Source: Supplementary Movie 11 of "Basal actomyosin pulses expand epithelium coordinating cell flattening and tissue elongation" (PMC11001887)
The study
The authors film the follicle cells, the epithelium that surrounds the growing oocyte in Drosophila egg chambers, during late oogenesis. They ask how actin and myosin networks at the basal side of these cells, the side facing the external matrix, relate to changes in cell shape. Egg chambers are dissected and imaged live in culture medium, slightly compressed to reduce their curvature.

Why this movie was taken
It shows the basal side of follicle cells at high resolution in the 'pre-wave' phase, before the cell-shape changes the authors study; a companion movie covers a later phase. Super-resolution random illumination microscopy. Left: Talin-GFP, marking focal adhesions. Middle: Sqh-RFP, marking myosin-II (labelled MyoII). Right: merge, Talin green and myosin-II red. Arrows in the first frame give the tissue axes: anterior left, posterior right, dorsal up, ventral down. No perturbation is described. The clock runs from 0 to 150 s over 31 frames, about 5 s apart if evenly spaced. Scale bar 2 µm.

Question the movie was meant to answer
How do the myosin-II and Talin signals behave over time, and how do they relate to each other in space?

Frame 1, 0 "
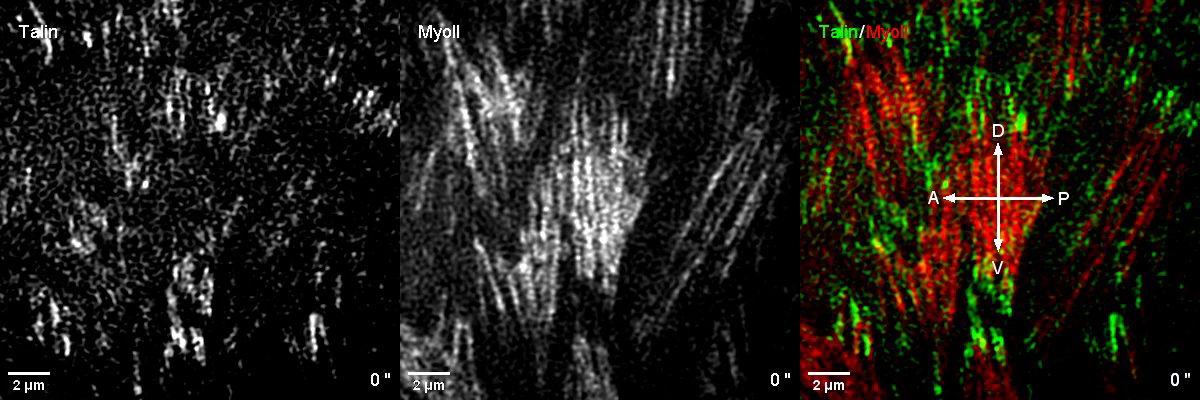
Each follicle cell grips the extracellular matrix around the egg chamber through its basal surface, where contractile actomyosin bundles lie flat like stress fibres. Integrin adhesions anchor such bundles, with Talin coupling integrin to actin, so myosin-II pulling on the filaments loads both adhesion and matrix. In other work, basal myosin rises and falls with a period near 7 min from stage 9 to the end of stage 10B (PMC5865161), contracting the basal side and favouring elongation along the anterior-posterior axis. The pre-wave cells filmed here probably still belong to that pulsing period, so 150 s could show part of a cycle.

The cells already have an organised, polarised contractile system. Myosin-II forms parallel, beaded cables running mostly dorsal-ventral; the beading probably reflects clustered motor filaments along the bundles. Myosin loading differs between arrays, which I treat as separate cells although no membrane is marked: the central one is densely packed, while its posterior neighbour has sparser, well-separated, tilted cables. These could be different phases of a pulse or stable differences, which one frame cannot decide. Talin forms short streaks aligned with the cables, concentrated near the dorsal and ventral ends of the central array, with only limited overlap with myosin. That fits end-anchored fibres, motors between and adhesions at the tips. Finer Talin speckle elsewhere may be diffuse protein or reconstruction noise.

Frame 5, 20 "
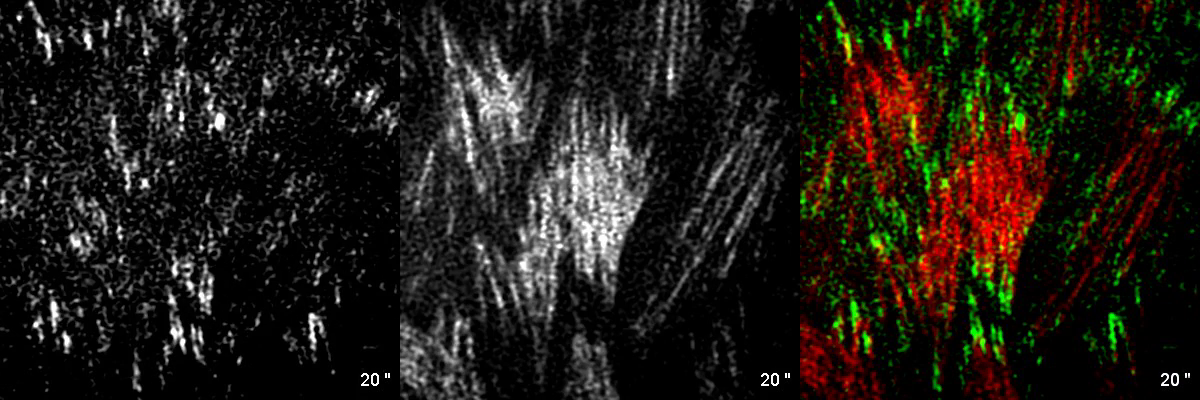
The contractile arrays begin to gain motors while their anchors still hold. Myosin-II rises by about 4% in the central array and about 9% in the core of the anterior-dorsal neighbour's array within 20 s, a small but steady gain, whereas the posterior neighbour keeps its sparse, tilted cables at the same level. A gain in two arrays but not the third suggests local motor recruitment rather than a change in illumination, though a slight tilt in focus could contribute.

Within the central cell, myosin cables that were cleanly separated become more confluent, as expected if motors load between bundles or neighbouring bundles shift together. The larger Talin streaks at the dorsal and ventral ends of the array, including one very bright plaque capping a dorsal cable tip, move by no more than about 0.05 µm, so the basal surface does not yet visibly shorten. The finer Talin speckle reshuffles from one time point to the next, as expected of noise or short-lived, unanchored molecules. Talin and myosin remain mostly separate, overlapping mainly at cable tips and along the central cell's slanting posterior edge.

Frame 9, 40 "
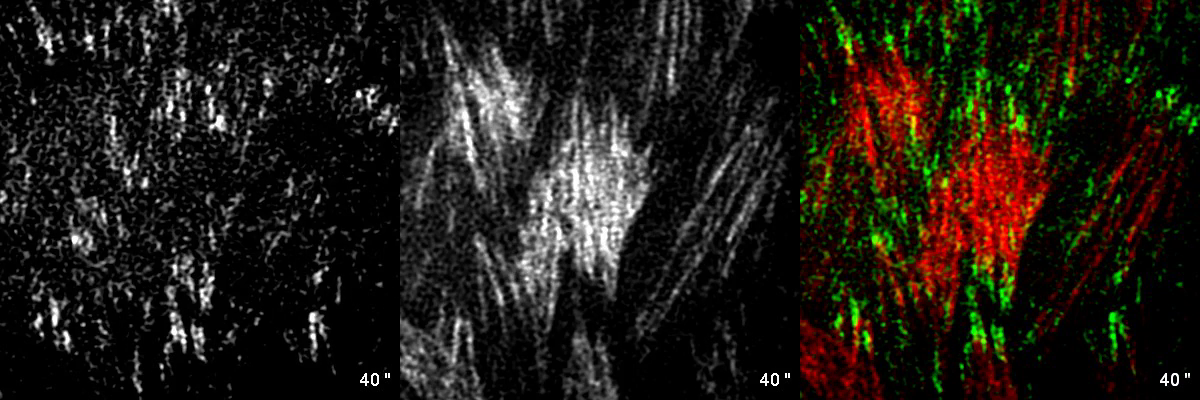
The central array starts to contract along its cables as it keeps loading motors. Its ventral Talin clusters shift dorsally by about 0.15 to 0.2 µm over these 20 s, while the Talin at its dorsal end shifts only slightly the other way, so the two sets of anchors come about 0.2 µm closer. Myosin-II meanwhile rises a further 6% in the array and its cables keep merging. This pairing fits motors pulling their end adhesions together, either by sliding them over the matrix or by drawing the matrix along; the movie cannot tell which.

The anterior-dorsal neighbour behaves similarly: its array gains about 6% more myosin, and the Talin at the dorsal end of its anteriormost cable moves about 0.1 µm ventrally, toward adhesions that stay put. The posterior neighbour neither gains myosin nor moves its Talin clusters appreciably, so the whole field is not simply drifting.

The bright plaque capping the dorsal cable looks smaller at 35 s but has largely recovered by 40 s, a fluctuation rather than loss of the anchor.

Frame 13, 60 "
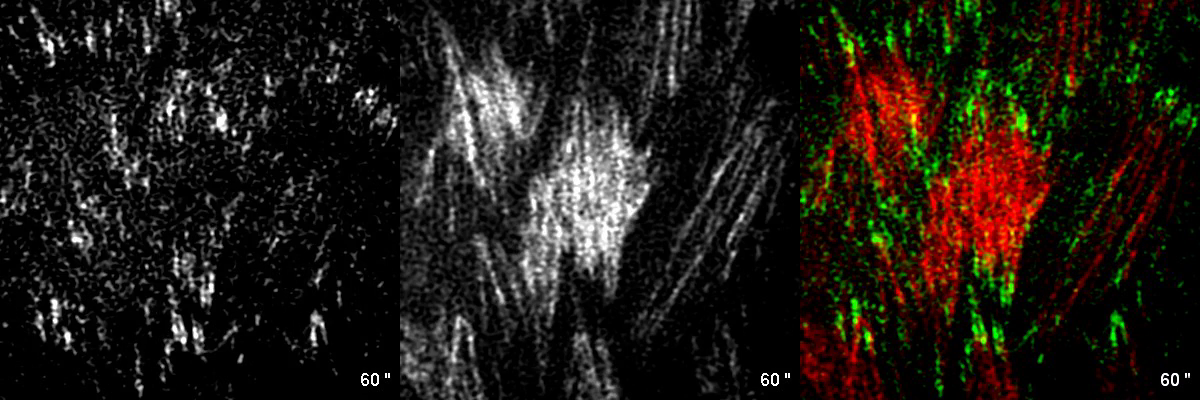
Two neighbouring arrays keep loading motors and shortening together. Myosin-II in the central array is now about 14% above its starting level, and the anterior-dorsal neighbour's core about 20% above its own, higher than at any earlier time. In that neighbour the Talin at the dorsal end of the anteriormost cable has moved about 0.3 µm ventrally in total, half of it in the last 20 s, while the ventral adhesions hold. The central array's end adhesions are also about 0.3 µm closer than at the start, though they close only slightly in this interval. The added motors therefore do some shortening work instead of only raising tension against fixed ends.

Recruitment is not uniform: the ventral end of the bundle just anterior and ventral to the central array has begun to fade, while its dorsal part brightens. The posterior neighbour's sparse cables persist without shortening.

The dorsal Talin plaque remains in front of its cable and is as large as at 20 s. In the anterior-dorsal neighbour a Talin streak still overlaps myosin near the bundle's ventral, posterior end, probably where motor-bearing cable runs into its adhesion.

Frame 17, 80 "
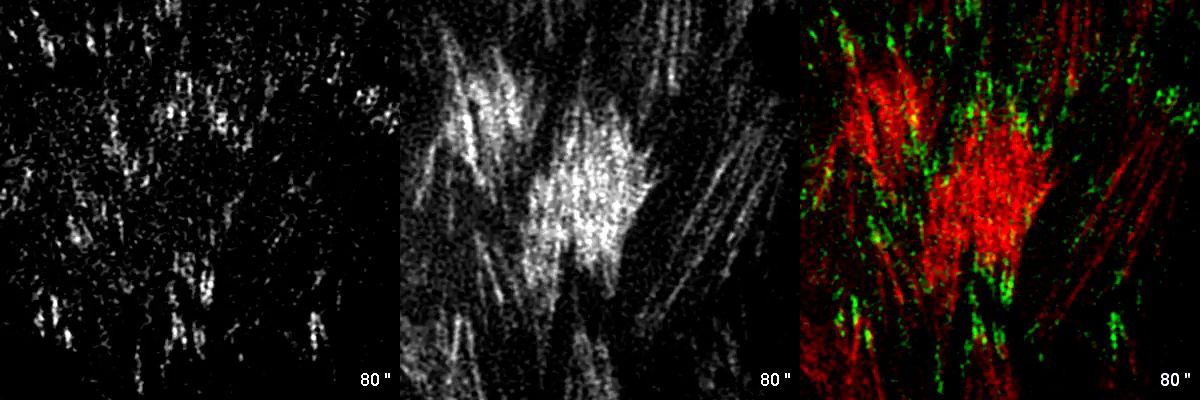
The two contracting arrays begin to diverge. The central array's myosin-II gain slows to a near plateau, with only its dorsal margin still filling toward the Talin streaks, while the anterior-dorsal neighbour's core slips about 4% below its 60 s level. Both keep shortening: the central array's end adhesions are now about 0.45 µm closer than at the start, and the neighbour's dorsal anchor has moved about 0.4 µm ventrally. Shortening that continues as loading levels off is expected if force outlasts recruitment, though force is not measured. The dark gap beside the neighbour's anteriormost cable, present since the start, stays open.

Talin now falls across the whole field, by about a third since 60 s, and by roughly a quarter in the clusters at the ends of the central array; the dorsal plaque shrinks with the rest. Such a field-wide loss, unlike myosin's local gains, is more likely bleaching or a focus change than adhesions disassembling, because the same clusters remain at the tips of the same cables. The posterior neighbour's sparse cables also look fainter, by about a tenth, without shortening.

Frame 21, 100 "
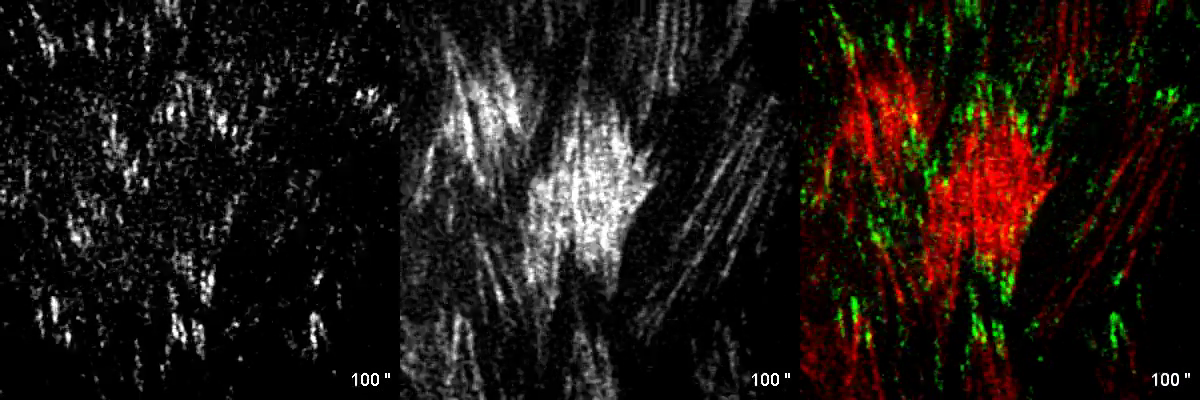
The central array levels off in motor load but keeps contracting. Its myosin-II peaks near 90 s at about 18% above the start and then stays flat, while its end adhesions are now about 0.5 µm closer than at 0 s. Loading shifts dorsally within it: the dorsal margin is about a third brighter than at the start, whereas the anterior-ventral extension has lost nearly a fifth. Contraction that gathers bundles dorsally, local recruitment or a slight tilt in focus could each cause this.

In the anterior-dorsal neighbour, myosin stays slightly below its 60 s level, and the dorsal anchor of the anteriormost cable has moved about 0.5 µm ventrally in total. The posterior neighbour keeps its sparse, tilted cables and does not shorten.

The same Talin clusters remain recognisable at the cable ends as they are carried inward, changing texture every 5 s, as expected if adhesion sites outlast the molecules exchanging within them, although reconstruction noise also alters their texture. Talin still borders the myosin-rich array, with overlap mainly at its margins.

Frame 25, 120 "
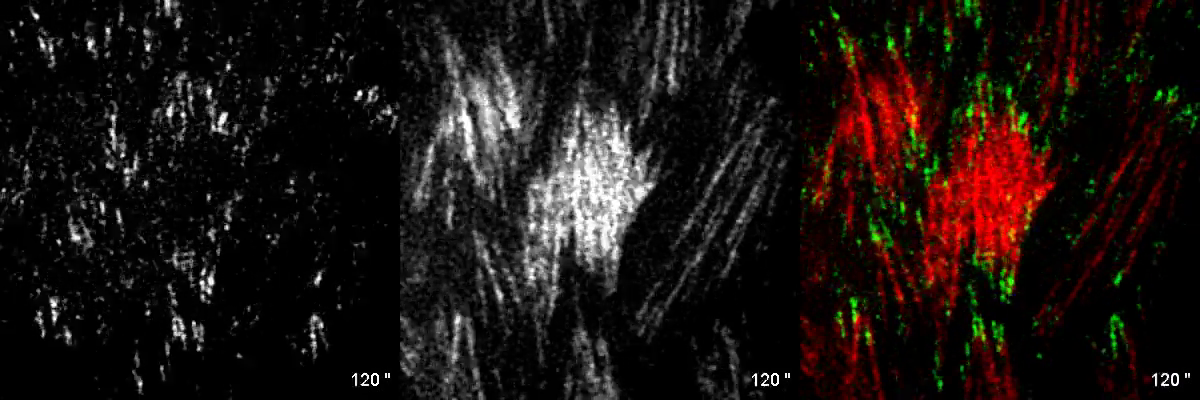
The anterior-dorsal neighbour is now losing motors while the central cell stays loaded. Myosin-II in the neighbour's core drops by about 8% in 20 s, thinning between bundles so that its cables stand out. After its earlier gain, this looks like the falling side of a local pulse, although sharper focus could contribute. The central array holds the same level over this interval, so the fall is not bleaching of the whole field, and the two cells are no longer changing in step.

Movement follows the same split. The dorsal Talin anchor of the neighbour's anteriormost cable stops advancing, about 0.5 µm from where it started, as motors leave. In the central array the ventral clusters move further dorsally, and the end adhesions are now about 0.65 µm closer than at the start. The Talin clusters at the dorsal tips of the cell ventral to it also drift dorsally, which may mean that the contracting array pulls on its neighbour.

Talin dims further across the field, with finer speckle fading most, yet the clusters remain at the cable ends. The elongated cluster between the two cells holds position.

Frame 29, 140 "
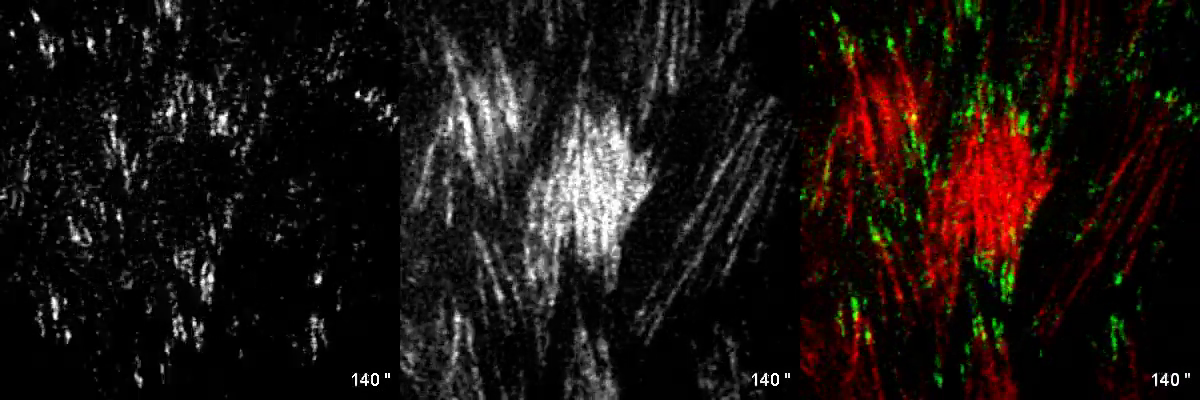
The anterior-dorsal neighbour keeps losing motors, so its fall is now sustained. Myosin-II in its core drops about another 8% over these 20 s, to about a fifth below its 60 s level and slightly below where it began, while the central array stays flat. One array has thus risen and fallen as the next rose and held, which fits pulses that differ in timing between cells; a gradual focus tilt remains possible. The neighbour's Talin anchors have not moved apart again, so losing motors has not yet let it relengthen.

The central array nears the end of its contraction. Its end adhesions are about 0.7 µm closer than at the start, roughly 8% of the distance between them, and now close only slowly. The posterior neighbour remains sparse and its Talin clusters have not converged, so the shortening is local.

The elongated Talin cluster beside the anterior-dorsal neighbour looks slimmer at 140 s but keeps its place. Dorsal to it, one small spot of Talin-myosin overlap persists on the posterior cable, probably where the motor-bearing bundle enters its adhesion.

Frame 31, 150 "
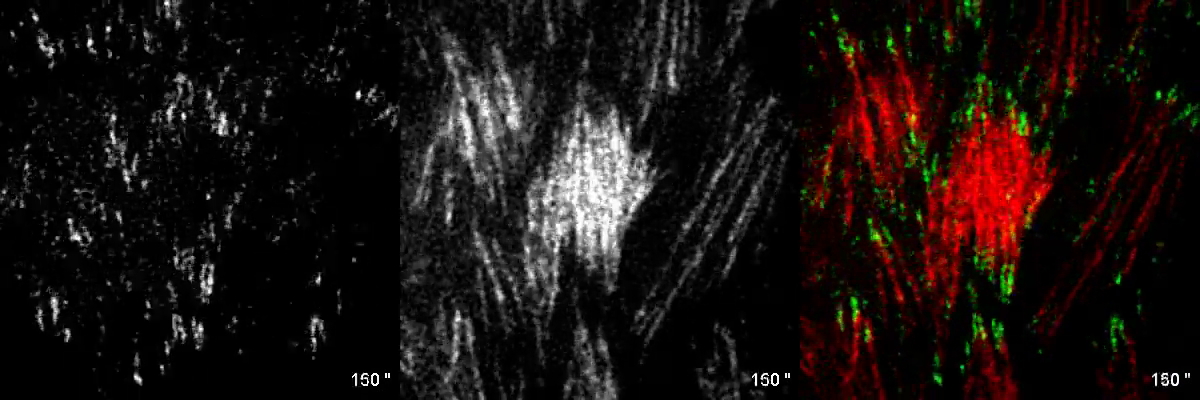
The movie ends with the central array contracted and still loaded, and the anterior-dorsal neighbour still losing motors. The neighbour's core myosin falls again, to about a quarter below its 60 s level, while the central array stays within a few per cent of its plateau. Neither array's end adhesions move measurably in these last 10 s, and neither has relengthened. The posterior neighbour's cables stay sparse and tilted. These separate time courses argue against a synchronised basal pulse, but they fit pulses running out of step, each longer than this movie can show in full.

The elongated Talin cluster beside the anterior-dorsal neighbour looks broader again in its middle, so its slimming at 140 s was probably fluctuation rather than adhesion loss. The overlap spot on that neighbour's posterior cable is fainter but not clearly gone, and a few small overlaps dot the central cell's slanting posterior edge.

Most Talin still caps or borders the myosin-rich bundles, consistent with end-anchored fibres. Adhesions that persist while being drawn together could pass tension to the matrix and to adjacent cells, although force itself was not measured.

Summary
Follicle cells grip the external matrix through basal myosin-II bundles, mostly dorsal-ventral, with Talin-containing adhesions concentrated near their ends. Two neighbouring arrays load motors and shorten. The central array's myosin rose about 18% by 90 s and then held, its cables becoming confluent, while its dorsal and ventral Talin clusters came about 0.7 µm (roughly 8%) closer. The anterior-dorsal neighbour's core gained about 20% by 60 s, then fell to about 10% below its start; the dorsal anchor of its anteriormost cable moved about 0.5 µm toward steady ventral adhesions, mostly before 100 s. The dark gap beside that cable was there from the start. The posterior neighbour kept sparse, tilted, slowly fading cables and did not shorten, so the convergence is local rather than drift. The anterior-ventral extension lost about a third of its myosin. Talin clusters persisted at the cable ends as they moved, while Talin dimmed across the field, mainly after 50 s, perhaps from bleaching or focus.

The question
The movie answers this in large part. The spatial relation is clear: at 0, 40, 80, 120 and 150 s, most Talin streaks cap or border myosin-rich bundles and lie along the same axis, with overlap mainly at bundle ends and array margins. Earlier work also places Talin at both sides of basal myosin fibres (PMC5399299). This supports end-anchored, stress-fibre-like bundles, though actin is not labelled. Over time, myosin rises in two arrays, then falls in one, while the adhesion sites last 150 s and are drawn together; compare 0, 60, 100 and 150 s. The rise and fall in the anterior-dorsal array fits part of a pulse, but no full cycle appears, and the known basal period is about 7 min (PMC5865161). Any coupling between myosin level and Talin amount is unresolved, because Talin falls everywhere.

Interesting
First, shortening accompanies motor loading and then outlasts it: the central array keeps contracting for about 50 s after its myosin levels off. Its adhesions may slide, or the matrix may be pulled with them. I am fairly confident of the convergence, since the posterior cell does not share it, but not of the mechanism. Labelling collagen IV beside Talin would show whether the matrix moves.

Second, neighbouring cells follow different motor time courses: one rises and holds, one rises and falls, one stays sparse. They could be at different phases of a slow pulse, perhaps set by Rho-kinase activity, or differ stably. A slow focus tilt could contribute. Imaging shallow z-stacks for 20 to 30 minutes with a ROCK reporter would separate these.

Third, the central array fills dorsally as its anterior-ventral extension fades. Motors may redistribute along bundles, or the extension may belong to another cell or leave focus. My confidence is low. A membrane marker would settle ownership, and photoconverting myosin in the extension would test whether its motors move into the main array.

